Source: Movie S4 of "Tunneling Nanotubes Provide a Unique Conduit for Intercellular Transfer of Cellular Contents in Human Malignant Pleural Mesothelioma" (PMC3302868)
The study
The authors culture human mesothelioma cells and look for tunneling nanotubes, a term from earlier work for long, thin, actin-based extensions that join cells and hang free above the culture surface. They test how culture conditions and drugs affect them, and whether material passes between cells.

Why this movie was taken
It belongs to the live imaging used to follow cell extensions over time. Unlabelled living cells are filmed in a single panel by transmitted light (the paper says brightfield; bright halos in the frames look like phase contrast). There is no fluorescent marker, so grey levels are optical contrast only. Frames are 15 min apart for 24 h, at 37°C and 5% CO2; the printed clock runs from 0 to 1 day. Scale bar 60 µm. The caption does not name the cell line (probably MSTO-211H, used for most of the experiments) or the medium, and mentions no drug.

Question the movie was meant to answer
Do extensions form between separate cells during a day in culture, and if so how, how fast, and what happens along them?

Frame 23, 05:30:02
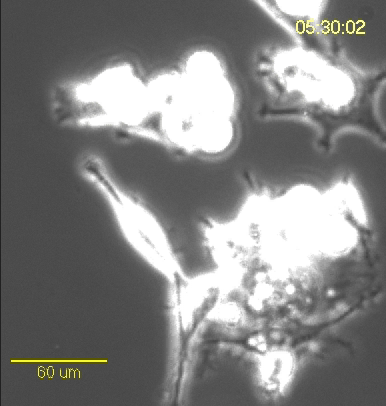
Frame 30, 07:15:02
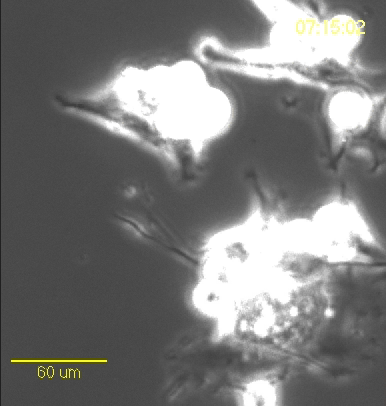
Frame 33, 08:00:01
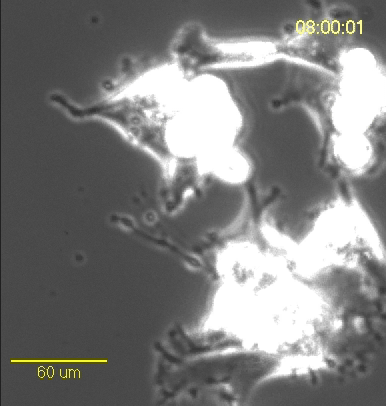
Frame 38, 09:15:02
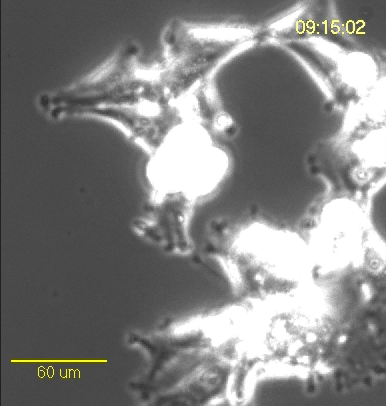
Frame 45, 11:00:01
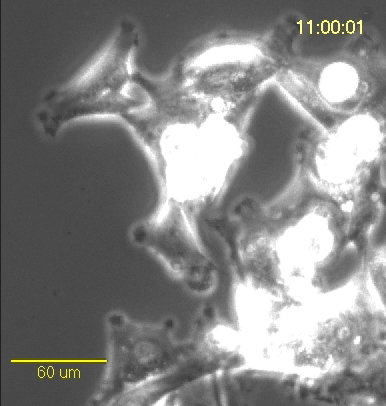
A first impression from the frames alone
A leftover retraction fibre appears to become a link between two cell groups. Seen: threads lengthen while the mass draws back and their outer ends stay nearly fixed. The upper cluster's foot then overlaps the longest thread at about 09:00. A fine line joins the two groups until about 11:15, except at 10:30, and shortens as they close up. Established: thin intercellular links are usually explained by a protrusion reaching a neighbour or by two touching cells moving apart. Inference: growth of one cell onto another cell's retraction fibre would be a third route, and the fibre could guide contact. This is one event with 15 min sampling, and neither fusion nor free suspension is shown.

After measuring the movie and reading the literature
Thread left by a retreating cell bridges groups
In one event, a thread that the paper's movie caption apparently presents as a newly grown nanotube lengthens because its cell mass pulls away from a fixed tip, and a foot from a second cell group then spreads over it, leaving a short line between the groups that may or may not be a true connection.

The tests that would settle whether this is a true link (membrane label, depth, dye passage, faster frames) do not exist for this movie, and the one test of guidance came out against it. What follows rests on one thread and one event.

When a stretched cell lets go of the dish it often leaves thin retraction fibres, tied down at their far ends. A bipolar cell beside the central mass rounds up at 06:00, and threads remain where its upper arm had been. Over the next two and a half hours the longest thread grows from 32 to 89 µm. Along its axis the tip stays within 9 µm while the mass retreats by 56 µm. The thread is drawn out from behind; it has no net forward growth.

The paper's legend says that, after a thick extension retracts, three nanotubes extend toward another group of cells and pass cargo to it. The sequence fits these threads, although the match is my inference. The one ring-shaped body that can be followed moves back toward its own mass, somewhat faster than the mass retreats; that is opposite to the cargo direction the legend gives.

Meanwhile a foot from the upper cluster spreads downward and covers the thread at 09:00. Until 10:00 a fine line runs from foot to mass on the old thread's axis, clearly above parallel control lines, though turned by about 10 degrees. It is shifted at 10:15, undetectable at 10:30, and a line is visible again from 10:45 to about 11:30, when the groups meet. Whether this later line is the same thread is undecided. Shortening is only approximate. The sister threads, also in the foot's path, left no line that I could identify.

The foot was already heading down before contact and kept its course, about 75-83 degrees below horizontal against 30-40 for the thread. It crossed the fibre and did not follow it. A peaked corner where the line meets the foot hints at attachment; a line that seems to run on through the foot suggests overlap. No second case was found in S4, and S1-S3 cannot test it.

The nearest opened paper names protrusion, moving apart, and two protrusions meeting. Reviews say retraction fibres and nanotubes are hard to separate, and neighbours engulf vesicles on retraction fibres. I found no report of a foot taking over a neighbour's fibre, but one ambiguous event does not establish it. The sounder result is that the measured thread, apparently presented as an outgrowing nanotube, lengthens like a retraction fibre.

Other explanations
1. Outgrowing nanotubes toward the upper group (apparently the caption's reading). For: the threads point loosely toward that group; the tip reads up to 9 µm farther out by f31. Against: no net tip advance in 2.5 h while the base retreats. About 7%.
2. Chance crossing without attachment: foot over or under a fibre stuck to the dish. For: foot direction unchanged at 40-50° to the fibre; a line appears to continue through the foot in f44-45; sister threads leave no line. Against: in f40-42 the line meets a peaked, bright-edged corner of the foot, suggesting but not showing tension. About 55-60%; compatible with the observation as worded.
3. The later line is a separate filopodium or lamella edge. For: f42 offset, f43 absence, angle change. Against for f37-41: collinear with the old fibre. About 20% for f37-41, about 50% for f44-47.
4. The fibre guided or anchored the foot. For: by eye, the foot's left corner comes to rest near the fibre's end bulb and stays through f46, and its lower edge lies nearly along the fibre at f38-39. Against: no measurable turn. About 15-20%.
5. Beads as cargo to the receiving group. The 1 trackable ring body moved 25 µm in 45 min toward its own mass, at least as fast as the base recedes (33 versus 21 µm/h). Elastic drag could explain this but the excess speed is unexplained. Beads at f36 cannot be tracked. Cargo to the upper group: unsupported here.
6. Stage drift, focus or repeated frames: drift cannot make tip and base separate; no repeats; focus may explain part of the f43 loss.

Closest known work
Nearest opened: PMC5357912 (passages): three nanotube routes in time-lapse - touching cells move apart (95.4% in controls), a protrusion reaches a neighbour, two protrusions meet. Same: passive origin is common, and two processes can meet. Left as new: a neighbour spreading onto an already abandoned fibre, seen once and without proof of attachment.
PMC3302868 (opened): same movie and probably the same threads, read as outgrowing nanotubes; differs in mechanism.
PMC13237313 (passages opened): 2026 review with two modes, protrusion and dislodgement; searching it for retraction fibres returned no passage.
PMC13105407 and PMC13232226 (passages opened): nanotubes are hard to tell from retraction fibres by shape or markers; this event is not described.
PMC9786993 (passages opened): migrasomes on retraction fibres are often engulfed by surrounding cells; vesicles, not a residual line.
PMC7617726 (passages opened): migrasome review; nothing closer found.
PMC9926842 (abstract only): stromal-cell networks of retraction fibres and migrasomes.
PMC8257581 (abstract only): cells guided by marks cells leave behind.
PMC3460850 (companion article) was not available.

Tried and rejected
Automatic foot segmentation merged the foot with halos and the mass from f31; replaced by hand picks on a gridded zoom. The first line-contrast test was inflated by halo gradients; replaced by a two-sided test with parallel nulls. Speck-based drift tracking locked on the frame border. Searched S3 and the lower part of S4 for a second event: none resolvable. S1 and S2 do not show formation. Guidance tested by direction and not supported. Literature searches found no report of a retraction fibre being overrun to form a link, but they cover only titles and abstracts of open papers. Cannot be run here: dye passage, z-stack, laser cutting, faster sampling.

